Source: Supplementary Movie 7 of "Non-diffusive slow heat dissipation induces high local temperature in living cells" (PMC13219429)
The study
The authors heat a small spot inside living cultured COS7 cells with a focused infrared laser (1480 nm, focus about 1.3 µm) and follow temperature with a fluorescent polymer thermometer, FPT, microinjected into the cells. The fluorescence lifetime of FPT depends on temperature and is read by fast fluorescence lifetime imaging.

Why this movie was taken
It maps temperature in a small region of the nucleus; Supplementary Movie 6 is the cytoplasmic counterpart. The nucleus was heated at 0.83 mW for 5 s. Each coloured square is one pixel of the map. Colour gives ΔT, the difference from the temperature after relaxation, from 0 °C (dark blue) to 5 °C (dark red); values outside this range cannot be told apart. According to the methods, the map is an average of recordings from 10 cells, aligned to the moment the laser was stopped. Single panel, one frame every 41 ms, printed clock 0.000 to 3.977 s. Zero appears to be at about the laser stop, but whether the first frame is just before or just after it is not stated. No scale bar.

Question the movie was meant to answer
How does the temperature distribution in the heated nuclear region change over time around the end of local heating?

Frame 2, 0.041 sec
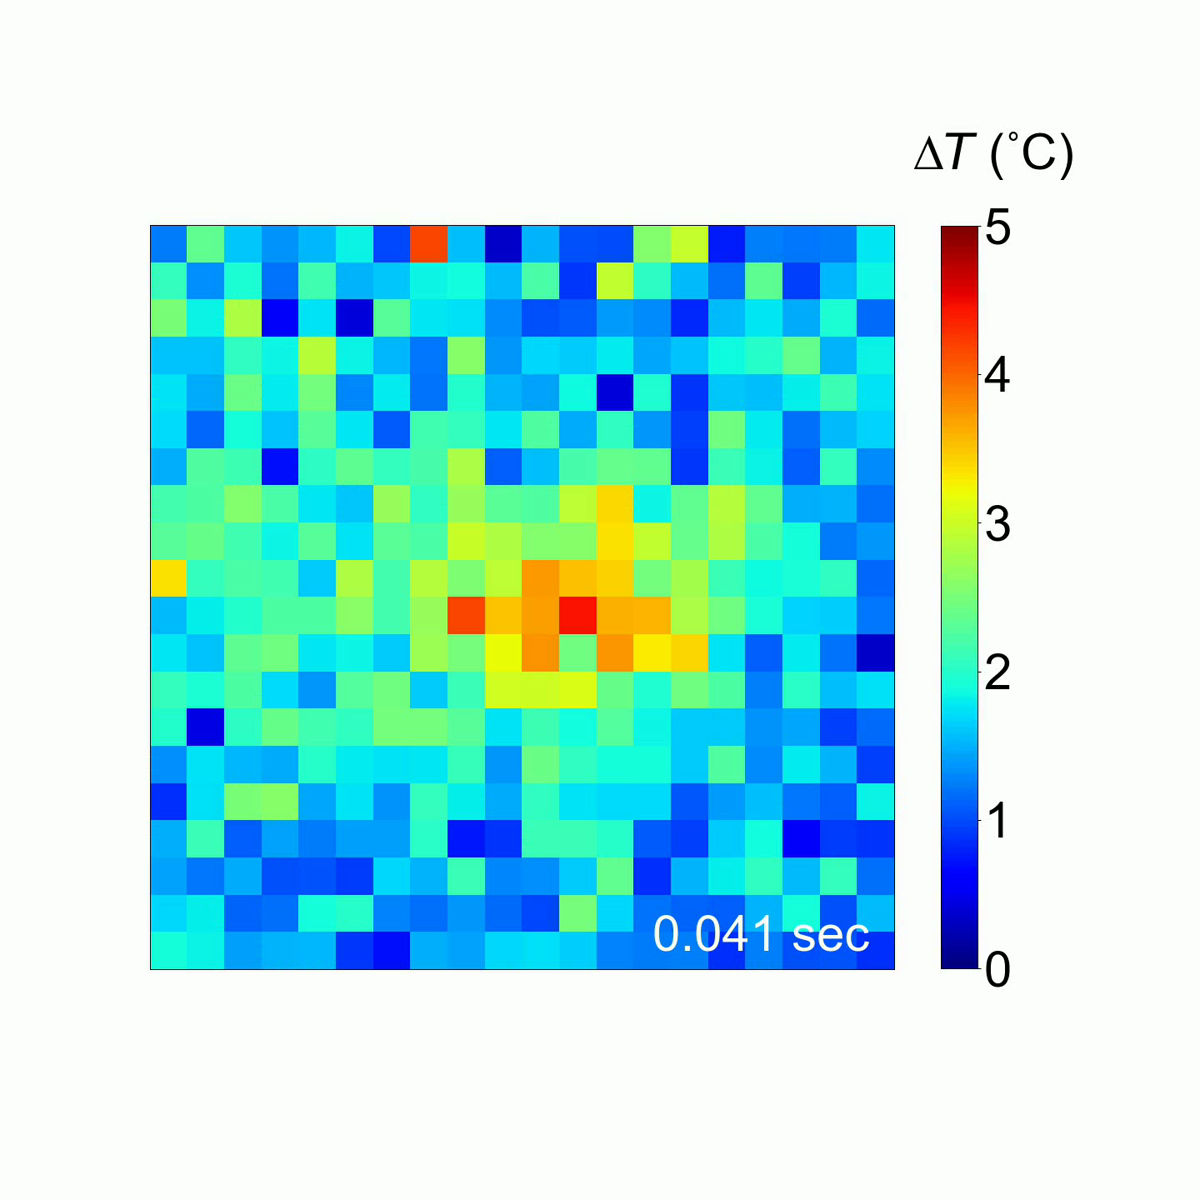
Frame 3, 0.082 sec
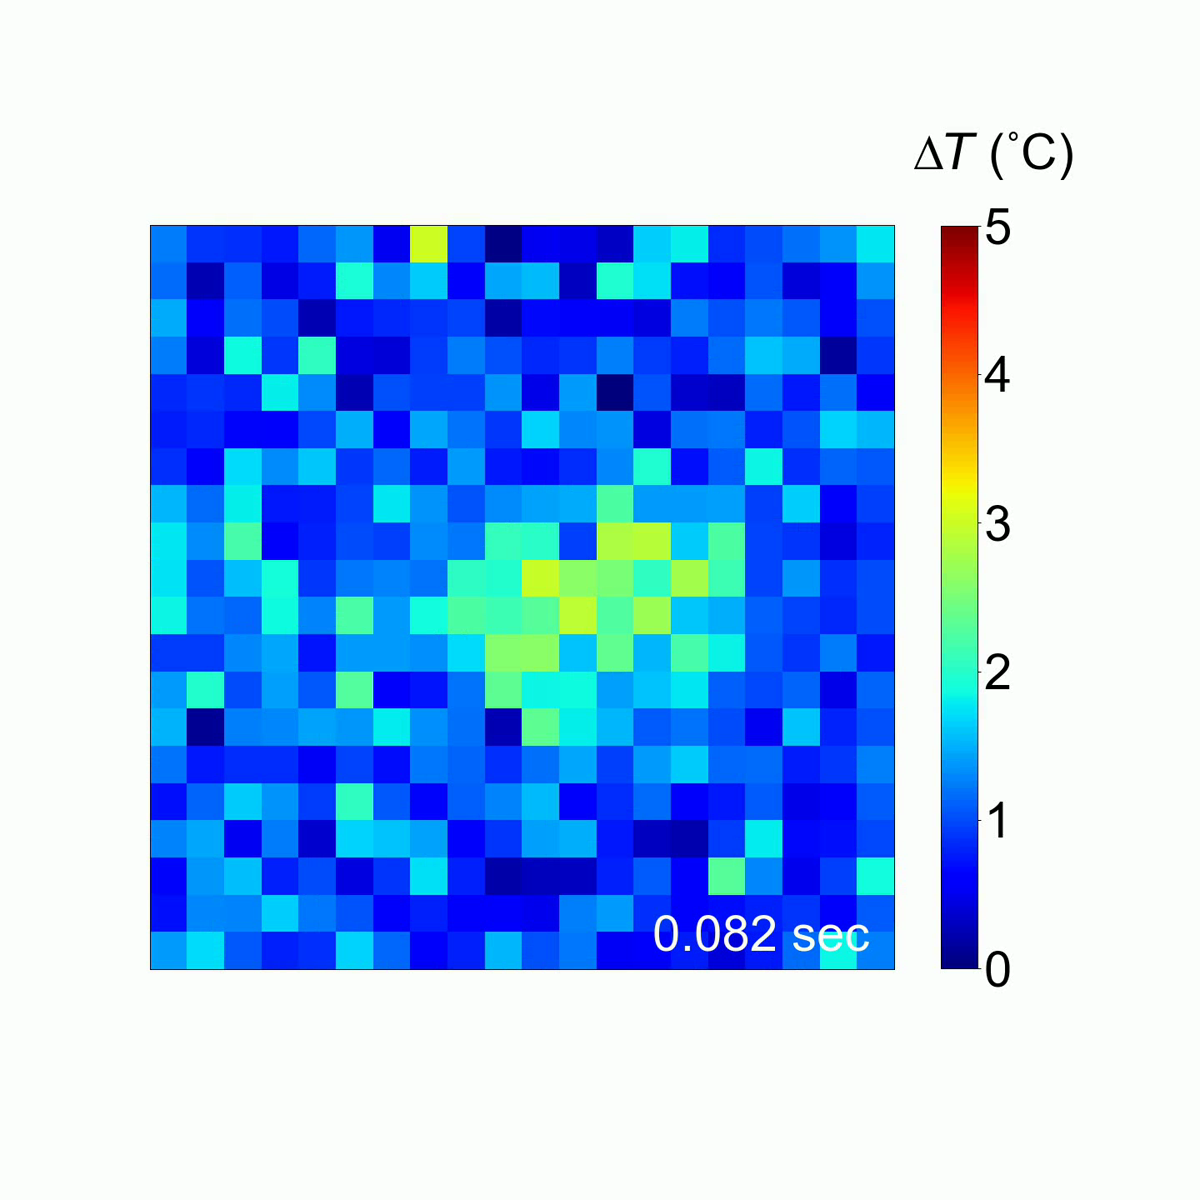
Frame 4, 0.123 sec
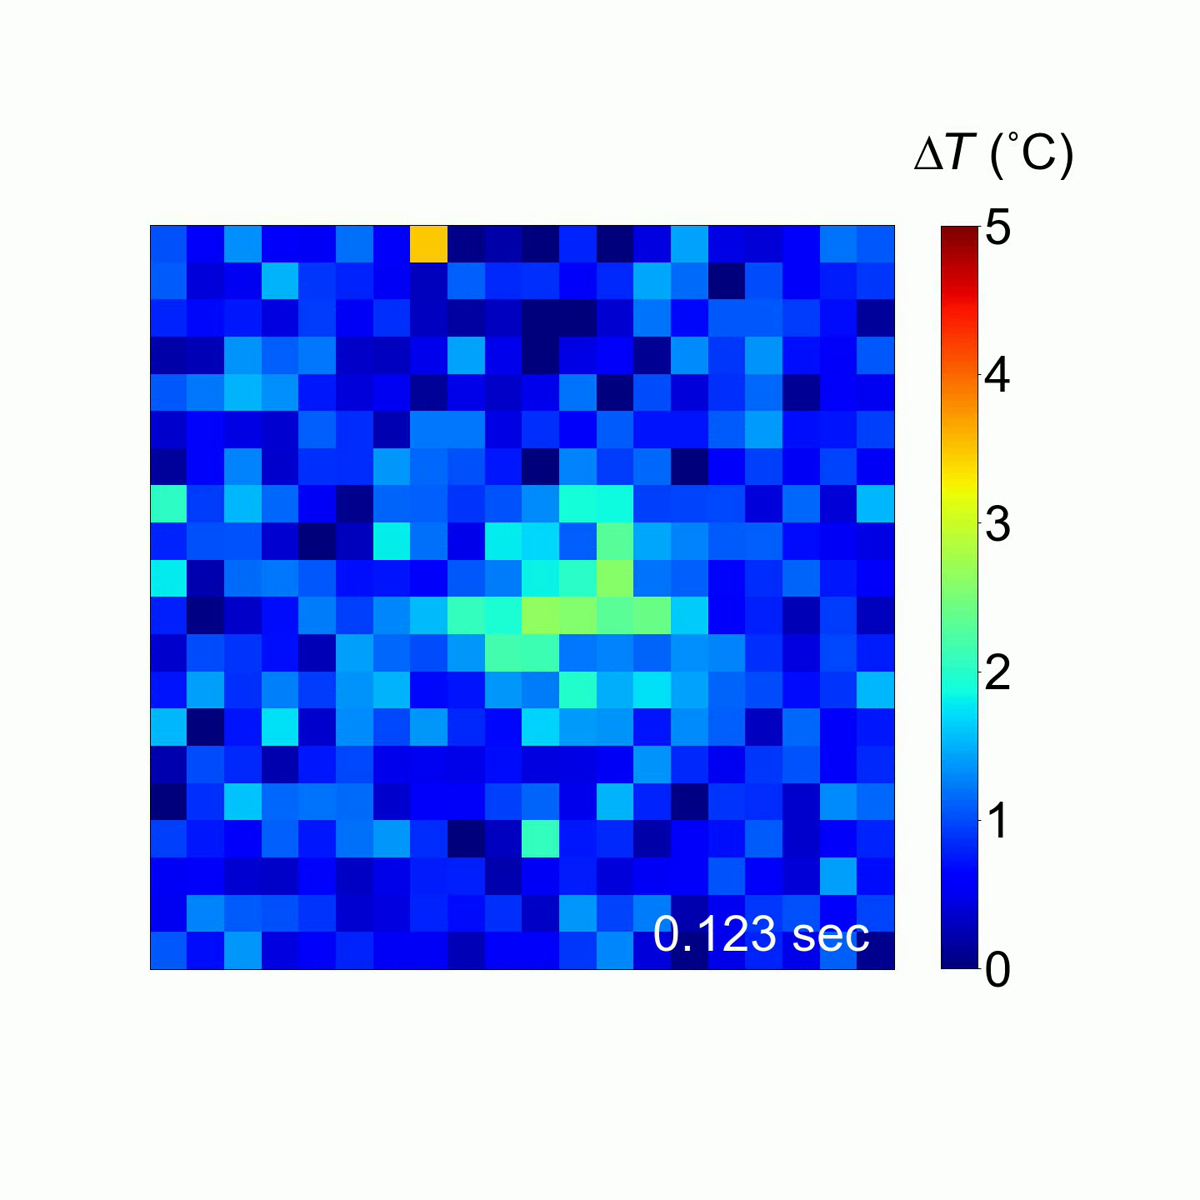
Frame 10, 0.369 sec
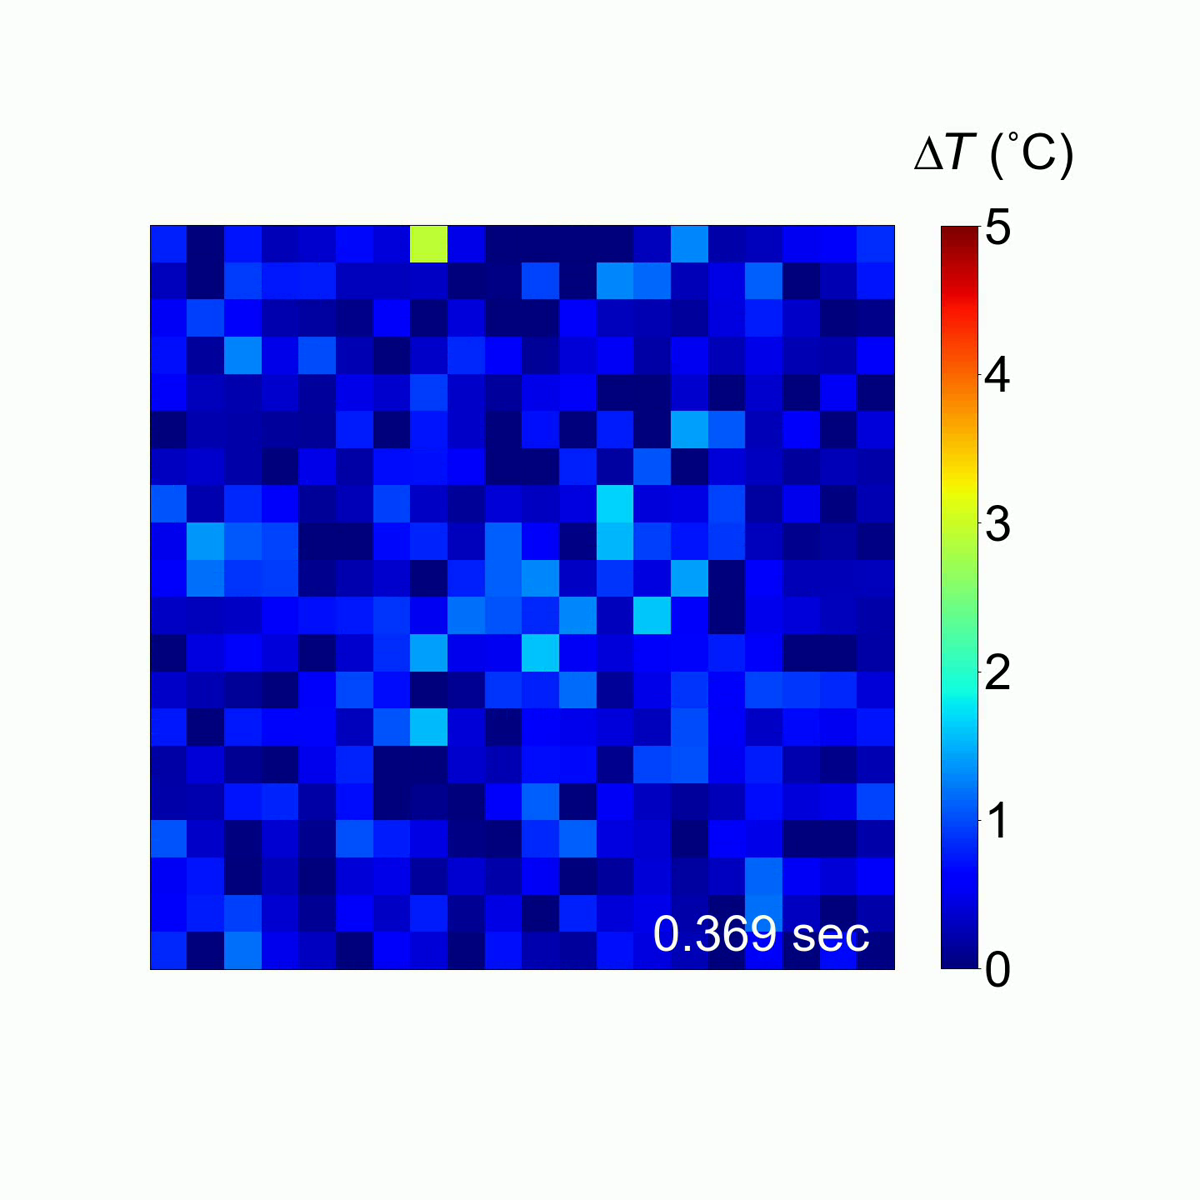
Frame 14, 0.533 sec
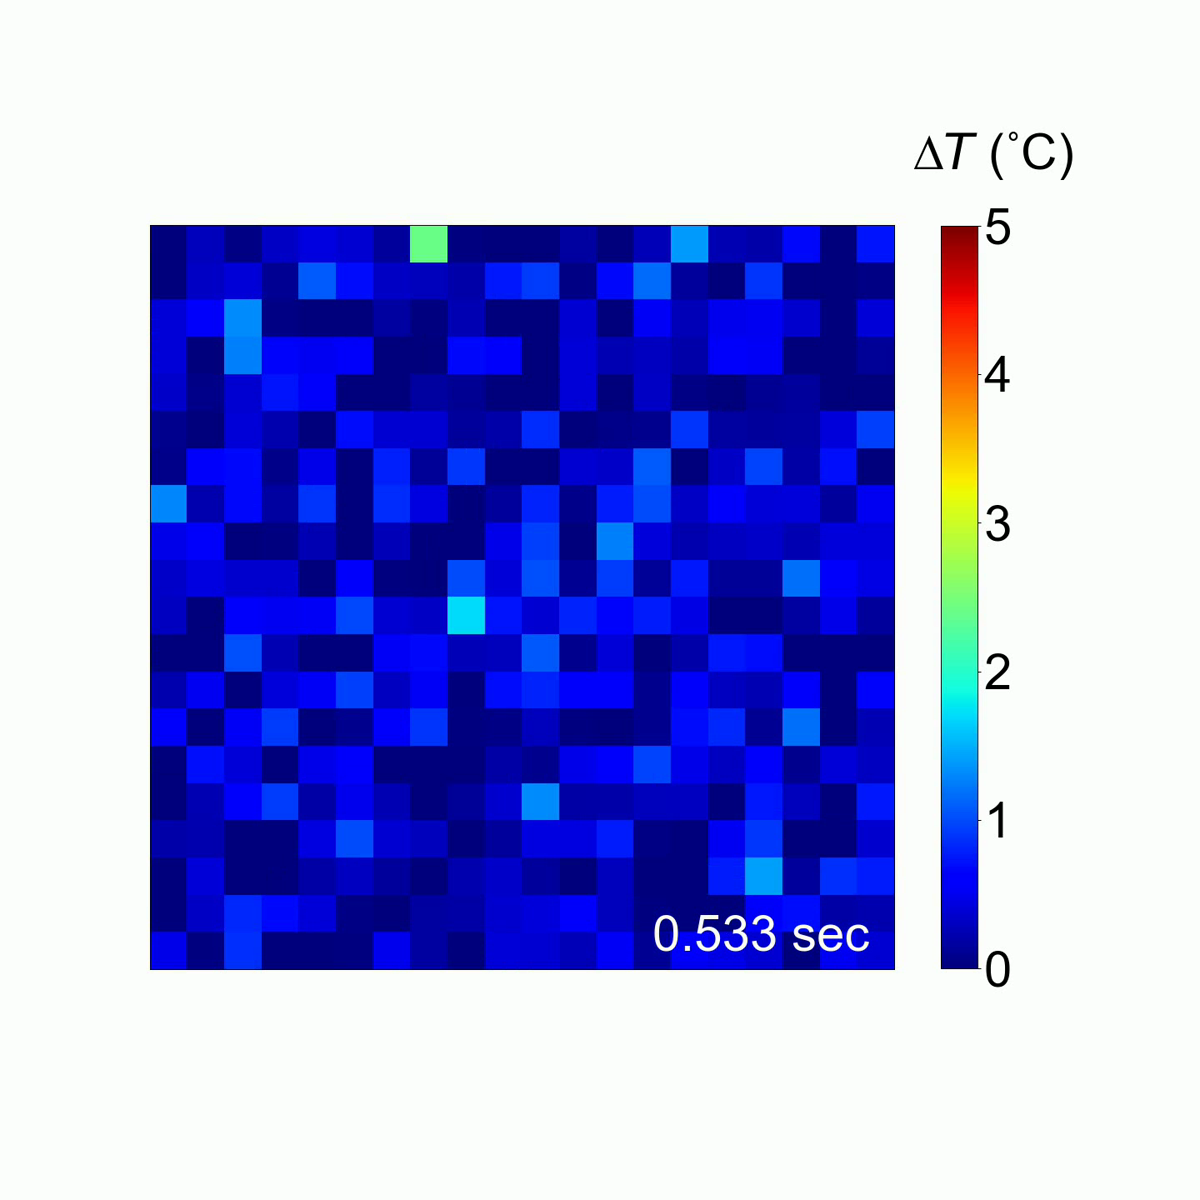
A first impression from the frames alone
A micrometre-scale warm patch outlives conduction by orders of magnitude. Seen in frames: nucleoplasm at the focus stays about 1.7 °C above the periphery at 0.041 s, 1.1 °C at 0.123 s and 0.5 °C at 0.369 s, and reaches the noise by about 2 s. It fades in place with no outward warm ring. Established: conduction in water erases micrometre gradients in under a millisecond. Inference: nuclear macromolecules may release heat gradually, for example through slow endothermic/exothermic rearrangement of chromatin or condensates, or FPT may recover, unbind or exchange slowly. The map cannot separate these.

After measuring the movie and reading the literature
Heated nuclear spot still reads warm afterwards
After a laser stops heating a spot in the cell nucleus, a fluorescent thermometer still reads that spot as warmer than its surroundings for about a second; this is the source paper's own published result, and the movie cannot show whether the spot is truly hot.

Does a small part of the nucleus stay warm after the heating laser goes off? As the thermometer reads it, yes, in the one nuclear map available, an average of 10 cells. What causes it is untested: no second probe was mapped at the spot, and these files cannot supply that test.

I turned the colours back into degrees and compared the spot with a ring around it. The excess is 1.2 °C at 0.082 s, 1.1 °C at 0.123 s, 0.42 °C at 0.369 s and 0.12 °C near 1 s. None of 161 discs placed elsewhere reaches the spot's value up to about 1.9 s. From 0.082 to 0.53 s the spot keeps its place and width; later fits are too weak to say. The first reader's numbers hold, but the 0.041 s value should go, because the authors exclude that frame as unsynchronised.

The cytoplasmic map (10 cells) shows a weaker, shorter spot. Of three single-cell movies, one heated for 5 s keeps a weak excess; those heated for 0.5 s and 1 s do not. Against a special local process, the periphery also decays slowly, with similar time constants.

This is not new. The paper reports a gradient kept for about 200 ms in cytoplasm and over 300 ms in the nucleus, and Fig. 5b plots this movie's centre and periphery. It also varies heating duration and uses Rhodamine B, Cy3 and an insensitive copolymer, at whole-cell level. In Fig. 5b the panels labelled 205 and 246 ms look identical, and '287 ms' matches the movie's 0.246 s frame. The movie still supports the claim. I did not open the HeLa counterpart, Supplementary Fig. 22d.

Cause: conduction would erase such a patch in 0.003-0.02 ms. The reader's slow heat release would need 10^8 to 10^9 J per kg, at least a thousand times what unfolding biopolymers store (established knowledge). This is inference and assumes ordinary conduction around the patch. It leaves the reader's other suggestion, a slowly recovering state of the nucleoplasm or of the probe. Against a pure probe effect, FPT recovers within 9 ms in the authors' test and two unrelated dyes give the same whole-cell curve. I put a non-thermal slow state at about 50% and the authors' non-diffusive temperature at about 20%; the rest is undecided. The finding is real and already published.

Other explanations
(a) Authors' view: biomolecules held in high-energy states share energy with probes, a non-diffusive 'temperature' beside the conduction one. About 20%. For: three probes agree at whole-cell level, CP and liposome controls. Against: the energy estimate, unless temperature is redefined. The movie cannot tell this from the best guess.

(b) Slow recovery of FPT itself after long heating (hysteresis, entanglement, binding). About 20%, counted inside the 50%. For: duration dependence. Against: <9 ms recovery (heating duration of that test not found), matching Rhodamine and Cy3 rates. FPT diffusion (0.13 µm²/s) would broaden the patch only about 10% by 0.5 s, within error, so the width is not a test.

(c) Simple conduction with cellular properties. Under 3%: 0.003-0.02 ms for this patch; the paper's calculation gives µs-ms.

(d) Shutter/scan misalignment or averaging. Can inflate 0.041 s; under 5% from 0.082 s.

(e) Residual laser light. About 5%. Against: fast fall after 0.1 s pulses and in liposomes.

(f) Warmed glass, objective or medium. Could feed the whole-field tail; under 5% for a 0.7 µm patch.

The remainder is undecided.

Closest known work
PMC13219429 (opened; source paper, nearest): same finding, same data, same rejection of conduction. Left as new: only an excess measurable to about 1.4-1.9 s instead of 'over 300 ms', and an energy estimate; no new phenomenon.
PMC12677697 (opened, passages only): nanodiamonds find no significant change on metabolic stimulation, consistent with heat diffusion, and warn of probe-surface artefacts. Differs: no laser-heated patch, no relaxation.
PMC7242542 (abstract only): review of the 10^5 gap; same conflict, different experiment.
PMC5361139 (abstract only): thermal hysteresis in thermoresponsive micelles; a lead for rival (b).
PMC10959403 (abstract only): non-steady-state thermometry by optical diffraction tomography; a possible test.
Song et al., Chem 2021 (not opened; quoted by a reviewer): decay in cells more than two orders of magnitude slower than conduction.

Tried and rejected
Noise or chance: rejected by 161 displaced discs. Repeated frames as a cause of persistence: frames 3-8 are visibly different; the repeat is in the figure. Wider nuclear patch as biology: 2.2 against 1.2 px, but pixel sizes differ and it becomes about 0.70 against 0.55 µm; not claimed. Constant width as evidence against FPT memory: dropped, too weak. Left-right asymmetry of frame 1 (4.17 against 2.99 °C): present during heating, not pursued. Frame 2 as evidence: dropped.

